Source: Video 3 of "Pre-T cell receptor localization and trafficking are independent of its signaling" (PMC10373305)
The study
The authors express the pre-T cell receptor (preTCR) or the mature αβ T cell receptor (αβTCR) in non-immune human HEK293T cells and compare how the two receptors are localized and trafficked.

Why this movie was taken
It follows αβTCR in live, transiently transfected HEK293T cells. GFP is fused to the extracellular end of TCRβ (GFP is not shown). An AF647-labelled anti-GFP nanobody, which cannot enter cells unless bound to a receptor, is added at t = 0. Four panels, left to right: nanobody; mScarlet-RAB5A (early endosome marker); LAMP1-BFP (lysosome marker); overlay with nanobody red, RAB5A green, LAMP1 blue. The first three are greyscale. Spinning-disk confocal, 37°C. 41 frames; printed clock 00:01 to 00:41 min. The methods say one image per minute, whereas the caption says 1 frame/s; the clock is read here as minutes. Scale bar 10 µm.

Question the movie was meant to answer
Where is the nanobody label found in the cell over time after it is added, and how does its position compare with the RAB5A and LAMP1 markers?

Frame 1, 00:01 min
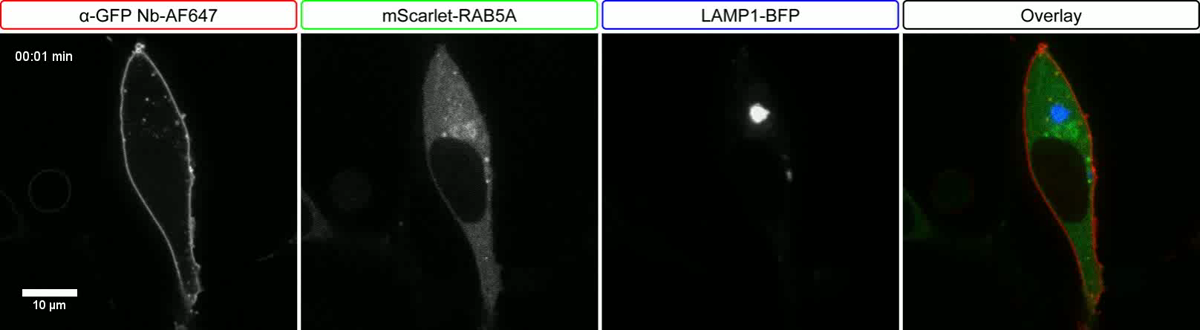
The αβTCR has reached the surface of this HEK293T cell and is exposed to the medium: one minute after addition, the nanobody traces an almost continuous line around the plasma membrane. The TCRαβ heterodimer normally needs CD3 chains to leave the ER, so this non-immune cell was presumably given them too. It lacks the T cell's specialised signalling machinery, so the experiment tests what the receptor's own sequences and general endocytic machinery do. The nanobody enters only with a receptor, so internal label reports receptors that were exposed at the surface. Being monovalent, it should not crosslink them.

Surface receptors generally cycle: they are taken up into RAB5A early endosomes, then either return to the membrane or move on to LAMP1-positive lysosomes.

Uptake already seems to have begun. A few faint nanobody puncta lie in the cytoplasm beside the nucleus, and some coincide with RAB5A spots. Their depth after one minute suggests rapid constitutive endocytosis, though labelling may have started slightly before the clock. Much RAB5A is diffuse, probably a cytosolic pool enlarged by overexpression, with endosomes gathered near the nucleus. LAMP1 is concentrated in one compact juxtanuclear mass, with smaller spots along the cell edge; the mass has no evident nanobody. Most labelled receptor is therefore still at the surface.

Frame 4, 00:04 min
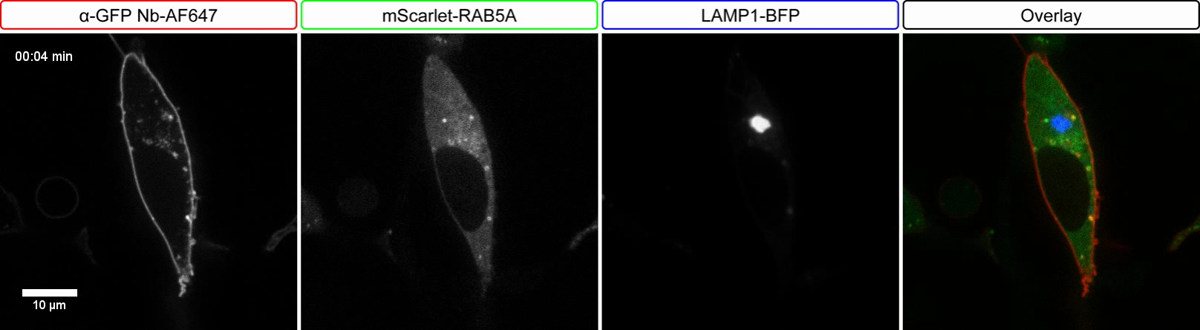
The cell is moving surface αβTCR into early endosomes. Nanobody-positive puncta have become more numerous and brighter in the cytoplasm between the nucleus and the LAMP1 mass, and several of the brightest coincide with RAB5A spots, including those along the side of the nucleus. Because the nanobody enters only on a receptor, this strengthens the case for continuing endocytosis. RAB5 generally promotes fusion of incoming vesicles with early endosomes, so the brighter spots are probably compartments that have pooled several uptake events. Dynein-driven transport along microtubules could explain their gathering near the nucleus, though individual vesicles cannot be tracked at this frame rate.

The plasma membrane remains strongly labelled, including thin protrusions that come and go within a minute. Recycling, new receptor delivery and continuing nanobody binding could all help sustain that signal. Some puncta now lie beside the LAMP1 mass without evidently filling it, so lysosomal delivery is not yet apparent.

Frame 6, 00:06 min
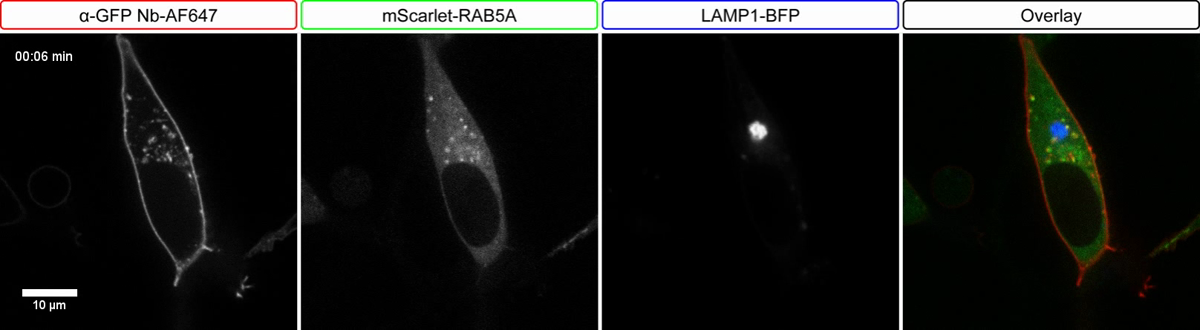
The cell is loading its early endosomes with αβTCR faster than it empties them. Nanobody puncta between the nucleus and the LAMP1 mass are now brighter, larger and more crowded, with most of the gain in the last minute, though a single optical plane exaggerates such steps as endosomes move through it. Many carry RAB5A, including spots just under the membrane in the tapering end of the cell, so receptor is probably entering from several parts of the surface.

Other puncta by the nucleus, some elongated, have nanobody but little RAB5A. They could be recycling carriers, endosomes that have shed RAB5, or uptake vesicles yet to acquire it; movement between channel exposures could also separate the signals.

Labelled endosomes now sit against the LAMP1 mass, but its interior remains without evident nanobody, so proximity is not yet delivery. The plasma membrane stays strongly labelled, so uptake has not visibly depleted the surface pool.

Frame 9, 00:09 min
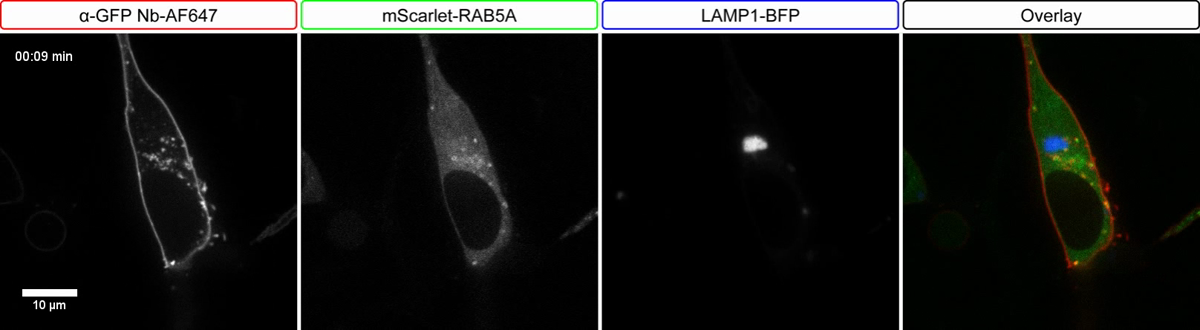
The cell is still filling its endosomes with αβTCR. Cytoplasmic nanobody signal rises every minute from 6 to 9 min, by about a fifth to a quarter in all, while the plasma membrane stays almost as bright, so uptake continues to exceed return to the surface and loss. Puncta also rearrange every minute in the cytoplasm between the nucleus and the LAMP1 mass, as expected of endosomes that fuse, divide and travel, though a single plane cannot give the whole-cell total. In activated T cells, internalised receptor can enter RAB11A recycling endosomes within a minute (PMC6763463), so some return to the surface may already accompany the filling.

Many puncta still carry RAB5A, including a bright pair at the cell's far tip from 8 min, so early endosomes also hold receptor away from the perinuclear cluster.

The lysosomes are mobile too: the LAMP1 mass shifts toward the nucleus and flattens, as expected of many clustered organelles being moved along microtubules. Nanobody puncta lie around it, but its interior has only about half the label of the nearby cytoplasm, so it still excludes the receptor.

The membrane flanking the nucleus has meanwhile grown short, receptor-bearing protrusions, probably actin-driven, while the surface remains strongly labelled.

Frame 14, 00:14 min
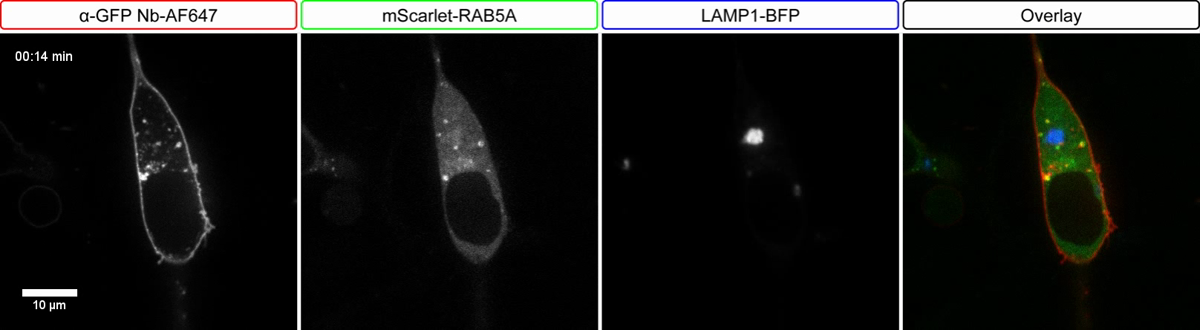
The cell is consolidating internalised αβTCR into larger early endosomes. From 10 min some appear as small rings carrying both nanobody and RAB5A, first next to the LAMP1 mass, then from 11 to 13 min beside the nucleus under the plasma membrane. In the rings, nanobody outlines the vesicle, as expected if receptor remains in the limiting membrane and has not been sorted into internal vesicles. RAB5-driven homotypic fusion probably builds them; overexpressed RAB5A may exaggerate their size. By 14 min, bright double-positive endosomes are scattered through the tapering cytoplasm, with a large one in the angle between the nucleus and the opposite membrane, where nanobody endosomes are starting to collect. Somewhat over half of the punctate nanobody signal coincides with RAB5A spots, about twice what chance overlap would give, so early endosomes are the main identified internal location.

Small nanobody spots overlap the LAMP1 mass from 10 min. Its interior, which earlier had about half the label of the nearby cytoplasm, now has about as much. The lysosomal region is therefore no longer free of receptor. These may be first deliveries, but endosomes lying above or below could look the same, and the level does not yet climb further.

Surface label persists, consistent with recycling, while many flank protrusions have retracted.

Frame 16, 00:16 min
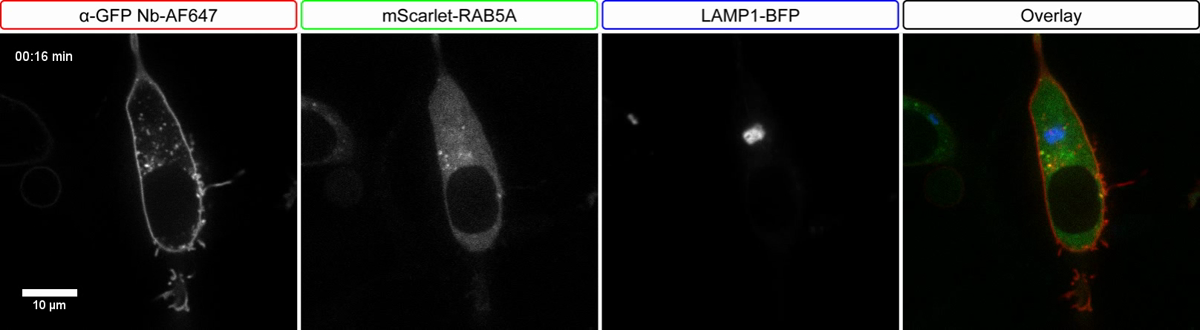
The cell still holds its internalised αβTCR mostly in small, scattered endosomes, so the consolidation seen at 14 min does not continue steadily. The large nanobody- and RAB5A-positive endosome in the angle between the nucleus and the opposite membrane is gone at 15 min, leaving smaller double-positive spots along the nuclear edge. Another large one lies at 15 min between the LAMP1 mass and the flank, and by 16 min it too is no longer seen. Fission or tubular recycling could break such endosomes down. However, the neighbouring cell's profile changes too, so a focal shift may simply have taken them out of the plane.

Faint nanobody spots overlap the LAMP1 mass at 15 and 16 min, and its label is now about level with, or slightly above, that of the nearby cytoplasm. Limited lysosomal delivery would fit, as would small endosomes packed among the lysosomes. The mass also sends a faint LAMP1 strand toward the tapering process, probably a lysosomal tubule drawn along a microtubule.

The neighbour has RAB5A endosomes but only a faint nanobody outline and little evident internal label, as expected if uptake depends on surface receptor.

The surface pool remains strong and extends onto new flank protrusions, including a long, probably actin-based filopodium, and onto a branched process beyond the cell's rounded end.

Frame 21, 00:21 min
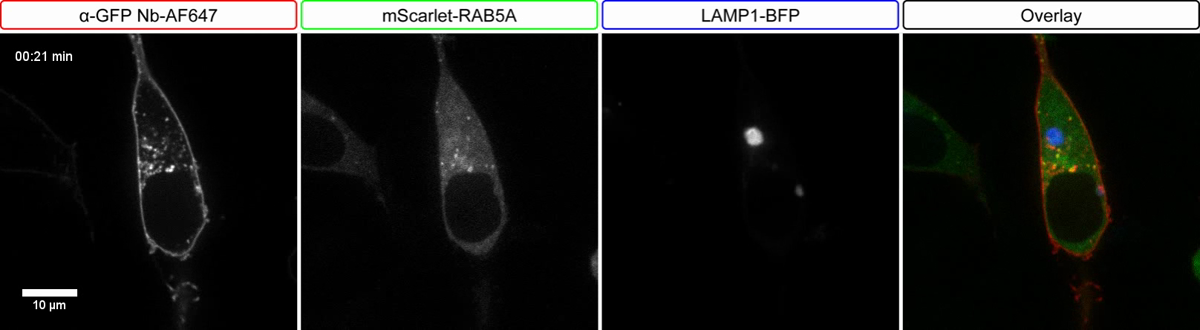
The cell is gathering internalised αβTCR around the nuclear face nearest the lysosomes. From 17 min a crowd of nanobody endosomes, many with little RAB5A, occupies the angle between the nucleus and the membrane opposite the flank, and it is still there at 21 min. Large nanobody- and RAB5A-positive endosomes appear near the flank membrane at 18 min, then are no longer prominent. By 20 to 21 min bright double-positive endosomes also line the nuclear edge. Inward, dynein-driven transport and fusion could produce this, and the RAB5A-poor crowd may be a recycling or later compartment. Cytoplasmic label relative to the surface has risen further since 9 min and is levelling off by about 18 to 21 min, as expected if exit now nearly matches uptake.

The LAMP1 mass changes from lobed to compact and rounded, probably as its clustered lysosomes pack together or rotate. Its nanobody label has risen to more than twice the 9 min level and is now similar to, or slightly above, the nearby cytoplasm, so receptor is no longer excluded from it, though no strong concentration shows there. At 21 min the small LAMP1 compartment beside the nucleus, close to the flank membrane, comes back into view. Nanobody partly overlaps it, but the adjacent surface label makes delivery uncertain.

The long filopodium has gone by 17 min and the flank becomes smoother by 20 to 21 min, while the membrane stays strongly labelled. Twenty minutes of uptake has therefore not visibly exhausted the surface pool, which still fits recycling or continued supply.

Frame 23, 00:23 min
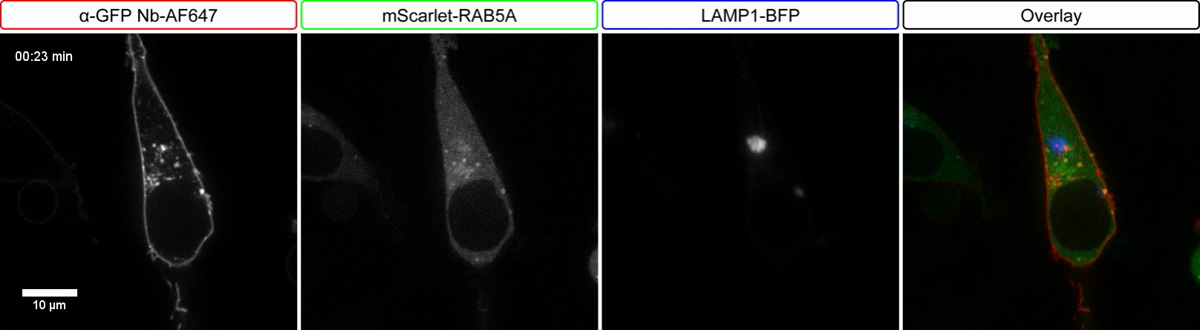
The cell is now bringing αβTCR to its main lysosomal cluster in excess of its surroundings, although most internal receptor still lies outside it. At 22 and 23 min the LAMP1 mass carries nearly twice as much nanobody label as the nearby cytoplasm, reversing the exclusion of the first nine minutes. At 23 min bright nanobody puncta sit against the mass, with one spot near its centre that has little evident RAB5A. That could be an endosome that has shed RAB5 and begun lysosomal delivery, or a recycling endosome packed among, above or below the lysosomes; the changed profile of the neighbour suggests some focal shift. The bright double-positive endosomes along the nuclear edge at 21 min are fewer by 22 min, but the RAB5A-poor crowd between the nucleus and the opposite membrane remains.

The flank LAMP1 compartment argues for caution. The nanobody overlap seen at 21 min is gone at 22 min, and at 23 min a RAB5A-positive endosome lies beside the compartment, so contact is the better reading there.

The LAMP1 mass again extends a faint thin strand toward the tapering process at 22 and 23 min, probably a lysosomal tubule drawn out along a microtubule. It carries no evident nanobody. The surface stays strongly labelled.

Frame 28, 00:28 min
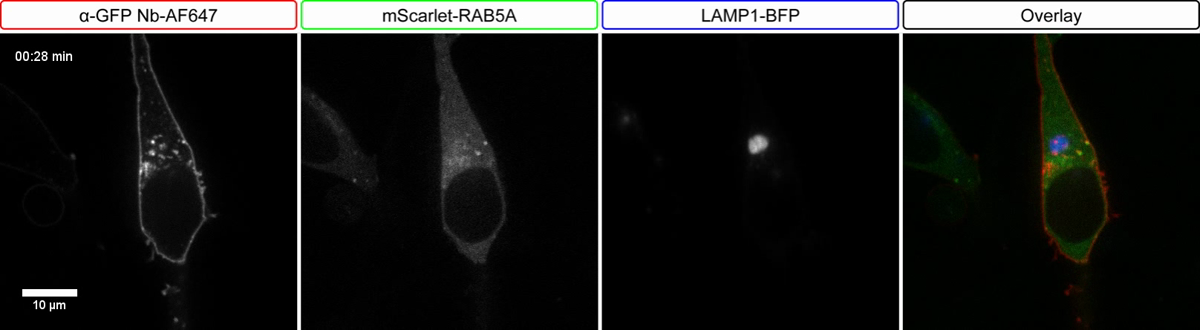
The cell now has αβTCR at its main lysosomal cluster in every frame. Nanobody spots with little evident RAB5A overlap the LAMP1 mass at 24 and 25 min, lie mainly at its edge at 26 and 27 min, and overlap it again at 28 min. The amount fluctuates, but averaged over the mass it is about four times the level at 6 to 9 min and exceeds the nearby cytoplasm throughout. Such persistence makes delivery by endosomes that have shed RAB5 likely, though small vesicles lodged among, above or below the lysosomes remain possible. Degradation cannot be read from this label.

Early endosomes are still handling receptor: a ring carrying nanobody and RAB5A touches the LAMP1 mass at 25 min, and another large double-positive endosome appears beside the nucleus under the flank membrane at 26 min. Neither stays prominent.

The nanobody-rich, RAB5A-poor cluster between the nucleus and the opposite membrane, present since about 17 min, persists. It could be a recycling compartment, though no recycling marker here tests this. The surface remains clearly labelled but is about a fifth dimmer than at 23 min, mostly along the flank; net uptake, bleaching or a change in focal plane could each contribute. The flank regrows short receptor-bearing protrusions from 26 min.

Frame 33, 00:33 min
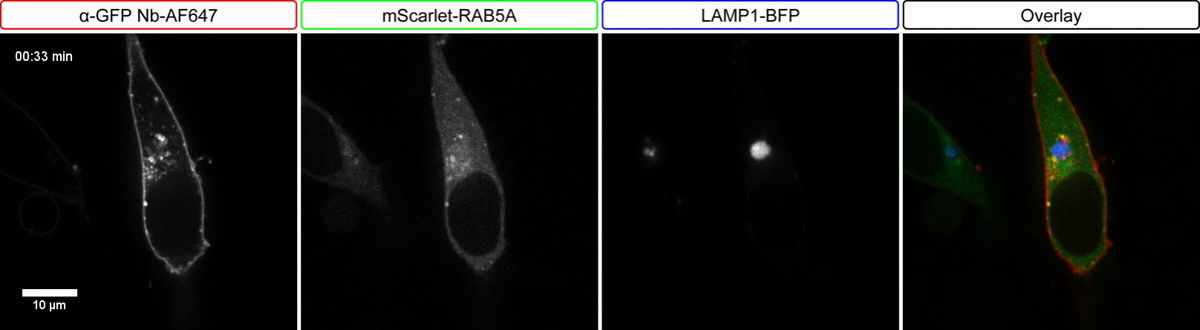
The cell is retaining αβTCR label in its main lysosomal cluster. The discrete nanobody spots overlapping the LAMP1 mass at 28 min lie mainly at its edge by 30 min, but at 31 to 33 min a more even nanobody haze fills the mass itself, at nearly twice the level of the nearby cytoplasm. Discrete spots giving way to diffuse label would fit receptor, or nanobody released from it, spreading through lysosomes. Small vesicles packed among the lysosomes, blurred by the optics, could look similar.

Early endosomes still crowd against the cluster: one positive for nanobody and RAB5A sits beside the mass at 31 min, and larger ones abut two sides of it by 33 min. Across the cytoplasm, rather under half of the punctate nanobody coincides with RAB5A spots, about twice the chance level, so early endosomes hold a substantial share but not clearly most of the internal receptor.

A second candidate for delivery is a small LAMP1 compartment between the nucleus and the opposite membrane. It has little nanobody at 30 min, but coincides with a bright nanobody spot at different positions at 31 and 32 min. If it is one moving organelle, receptor has probably reached a late endosome or lysosome there, although tethered vesicles could look similar. It is not evident at 33 min.

The opposite-side cluster gains RAB5A-positive spots by 33 min, so it is not purely a recycling compartment. The surface, dimmest at 29 to 30 min, brightens again by 33 min, so that dip was not simple receptor depletion or bleaching.

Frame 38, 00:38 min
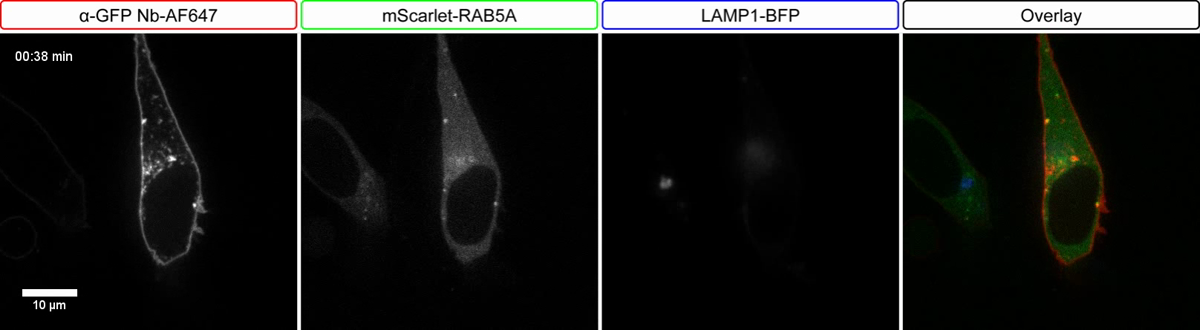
The cell is still routing αβTCR through early endosomes late in the movie. At 36 min a ring carrying both nanobody and RAB5A forms a distinct vesicle between the nucleus and the flank membrane, with receptor again in its rim. At 37 min several double-positive endosomes lie in that region, and by 38 min others sit just under the plasma membrane, in the tapering cytoplasm and beside the nucleus. Continuing uptake or recycling toward the surface could place them there. The nanobody-rich cluster on the opposite side persists.

Several nanobody spots with little RAB5A overlap the LAMP1 mass at 34 and 35 min, and at 34 min the mass carries as much nanobody as at any earlier time, about five times its level at 6 to 9 min. Delivery to this cluster therefore appears to be continuing. The mass then blurs and fades while the neighbour's lysosomes brighten by 38 min, so it has probably left the focal plane; its dimming shows neither lysosome loss nor an end to delivery.

The surface remains labelled, and the flank extends new, broader receptor-bearing protrusions by 38 min.

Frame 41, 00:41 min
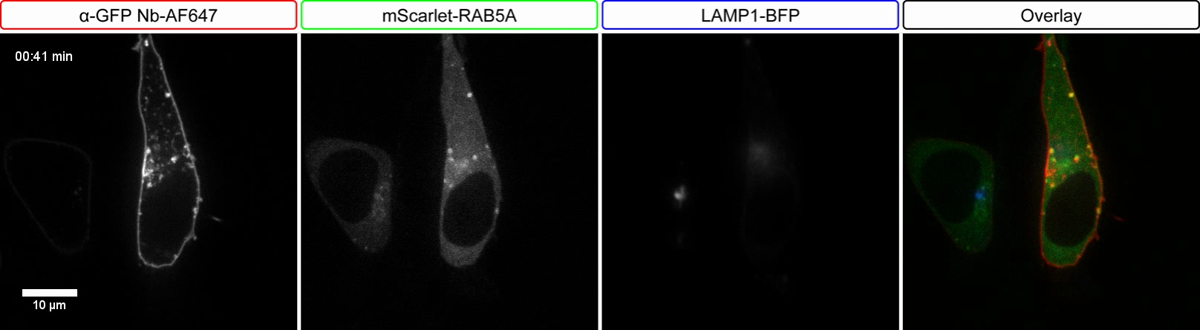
The cell ends the movie with αβTCR at its surface, in RAB5A-positive endosomes, in the RAB5A-poor perinuclear cluster and, to a lesser extent, in LAMP1 compartments. At 40 min, a small LAMP1 compartment between the nucleus and the opposite membrane coincides with a bright, RAB5A-poor nanobody spot, much like the candidate at 31 and 32 min. Another, near the far tip, overlaps nanobody from 39 min, its LAMP1 faint by 41 min. Together with the earlier label in the main lysosomal cluster, this suggests that delivery also reaches scattered late endosomes or lysosomes. Tethered vesicles remain possible, and the out-of-focus main LAMP1 mass cannot be assessed.

By 41 min, several nanobody- and RAB5A-positive endosomes lie near the nucleus and under the flank membrane, beside the persistent nanobody-rich cluster. Continued uptake with recycling or fresh supply best fits this lasting surface pool, though the label cannot separate those routes.

The neighbour's few faint nanobody puncta, already visible near its tip at 33 and 36 min, lie by 41 min close to its lysosomes and early endosomes, suggesting slight uptake there too, in keeping with its much weaker surface label.

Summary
This HEK293T cell displays αβTCR at its surface and continually takes some of it in. General endocytic machinery is enough for this, since the cell lacks T-cell signalling. The nanobody can enter only on a receptor, so internal label reports receptor that had been exposed outside. At 1 min nearly all label lines the plasma membrane, with a few cytoplasmic puncta. The endosomal pool then fills, unevenly: cytoplasmic label relative to the surface rises from about 0.1 at 1 min to 0.25 at 6 min, 0.33 at 9 min and 0.4 at 18 to 21 min, then stays near that level, as expected if uptake comes to balance exit. Ring-shaped double-positive endosomes appear at 10 to 13, 25 and 36 min, probably built by fusion. A nanobody-rich cluster gathers beside the nucleus from about 14 to 17 min. The main LAMP1 mass holds half as much nanobody as the nearby cytoplasm at 6 to 9 min, about as much at 10 to 14 min, and nearly twice as much at 22 to 33 min. The surface dims at 28 to 30 min and partly recovers, remaining labelled to 41 min, so recycling, new receptor delivery or continued nanobody binding must offset uptake. These times assume the clock reads minutes.

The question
The nanobody label is at the plasma membrane throughout, and an internal pool is added within minutes. A substantial part of that pool coincides with RAB5A: somewhat over half of the punctate signal up to about 14 min and rather under half from 15 to 33 min, against about a fifth to a quarter by chance. RAB5A itself dims over this period, so the decline is only suggestive. LAMP1 overlap comes later. The main mass first excludes nanobody, then gains about fourfold, as RAB5A-poor spots and, at 31 to 33 min, as an even haze, before it leaves focus from 35 min. Small LAMP1 compartments also coincide with nanobody at 31 to 32 and 39 to 41 min. The movie therefore shows the order surface, early endosome, then the lysosomal region. Entry into lysosomes is likely but not proven, because vesicles packed among the lysosomes could give the same overlap. One main cell in a single plane cannot give rates or degradation, and without preTCR it cannot support the comparison.

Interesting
A nanobody-rich, RAB5A-poor cluster lies between the nucleus and the plasma membrane from about 17 to 41 min, although some of its spots carry RAB5A. It could be a recycling compartment; confidence is moderate. In the companion RAB11A movie of the same receptor, a juxtanuclear cluster and many small vesicles share nanobody and RAB11A after ten minutes of labelling, and in activated T cells internalised receptor reaches RAB11A endosomes within a minute (PMC6763463). RAB11A imaging in this assay, and stripping surface nanobody to follow its return, would test this.

In ring-shaped endosomes, receptor follows the limiting membrane. It may be escaping sorting into internal vesicles and so remain available for recycling. I am fairly sure of the rings, less of their meaning, because overexpressed RAB5A can enlarge endosomes. Endogenously tagged RAB5A and electron microscopy would help; HRS loss would be hard to read, since it enlarges RAB5 endosomes by itself (PMC11914609).

The main lysosomal cluster goes from excluding to concentrating receptor over about 20 minutes. Gradual delivery is the simplest reading; confidence is moderate. An alternative is that recycling endosomes are drawn into the cluster: co-overexpressed RAB11 and LAMP1 can share a compartment that is absent at endogenous levels (PMC13102219), and LAMP1 is overexpressed here. Endogenously tagged LAMP1, RAB7, a lysosomal protease-activity probe and fast volumetric imaging, with and without a lysosomal inhibitor, would distinguish contact from delivery.

